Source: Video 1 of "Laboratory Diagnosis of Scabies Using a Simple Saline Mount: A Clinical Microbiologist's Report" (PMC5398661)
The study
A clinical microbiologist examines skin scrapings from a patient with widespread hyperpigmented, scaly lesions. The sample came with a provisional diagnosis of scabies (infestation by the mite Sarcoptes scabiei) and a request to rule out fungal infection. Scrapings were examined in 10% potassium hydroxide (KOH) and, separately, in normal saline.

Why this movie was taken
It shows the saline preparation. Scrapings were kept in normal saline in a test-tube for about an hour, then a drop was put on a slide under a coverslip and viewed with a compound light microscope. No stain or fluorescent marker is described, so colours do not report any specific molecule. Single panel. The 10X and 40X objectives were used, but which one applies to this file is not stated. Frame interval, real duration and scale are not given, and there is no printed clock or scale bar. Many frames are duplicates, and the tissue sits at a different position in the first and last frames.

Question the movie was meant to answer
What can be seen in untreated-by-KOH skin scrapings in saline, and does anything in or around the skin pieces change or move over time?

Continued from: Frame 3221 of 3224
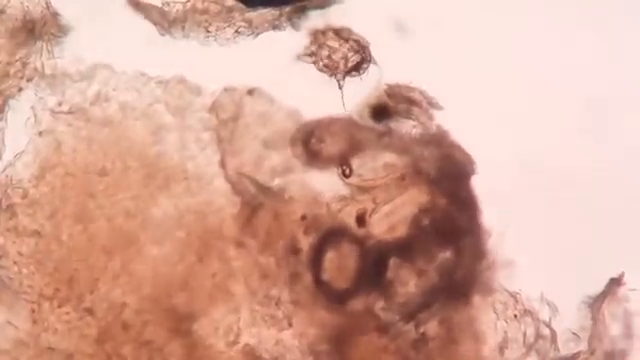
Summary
The shed sheet of dead, overlapping corneocytes stays passive throughout, moving only with the slide. A rounded body resting on it is a live mite, almost certainly *Sarcoptes*. It moves from the start: between frames 67 and 103 it closes on a keratin fold by about 0.3 of its width, and up to frame 1450 it repeatedly approaches, straddles and leaves that fold over as much as 0.65 of its width. Refocusing shifts fixed pieces at several depths by only about a tenth of its width, so it explains little of this. From about 1549 fine hairs wave beside the paused body. After outward swings near 2209 and 2479, it crosses the fold by 2584, travelling about its own width and leaving intact scale with no tether. Near 2625 it pulls a dark clump off the sheet's margin, works bent legs in full view (2683–2773), then leaves the scale. By 3079 it has parted from the clump, and its legs still stroke at the end.

Muscle-driven stepping explains the pauses, reversals and relocation on scale. Once the mite was afloat, flow may also have moved it. The two creased ovals, probably empty eggshells, and the granular mass beside them never moved. Real durations are unknown.

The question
The movie answers fairly clearly on movement and well on content. Saline preserves the layered corneocyte scale, probable eggshells (clearest at 1, 1044 and 1772) and a living mite. Compare frame 1611, where it sits by the fold, with 2584, 2990 and 3221, where it has crossed the fold and then left the sheet. Frames 2701–2773 show the legs best, folding and extending on a nearly still body; 3221 shows the ridged, spiny disc with two hair-bearing stubs. This strongly supports scabies and survival in saline, although a full leg count and the species are not resolved. No fungal filaments were identified, but opaque scale could hide them, so fungus is not excluded.

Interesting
1. The mite is about 0.9 of an oval's length. If the ovals are eggshells, it is too small for an adult female, since females reach 0.30–0.45 mm against 0.10–0.15 mm for eggs, whereas larvae measure about 0.2 mm and males 0.21–0.28 mm (PMC10909795). Only two legs with long hairs were seen at the end, which might suit a larva, but I am unsure. Counting legs and long bristles at high magnification, with a scale bar, would test this.

2. A mottled, rounded mass almost as big as the mite stays against the upper oval. It could be a dead, resting or moulting mite, or an unhatched egg; single faecal pellets should be much smaller. I have low confidence in any of these. Longer recording, gentle warming, then KOH clearing would separate them.

3. The mite made stepwise, reversing moves on scale, but turned and drifted after leaving it, although its legs kept working. Its short legs may need keratin to grip, making free saline a poor surface for walking. This is a tentative idea, since flow and a snagged clump also acted on it. Tracking several mites on scale and bare glass, with tracer beads to measure flow and dead mites as controls, would test it.

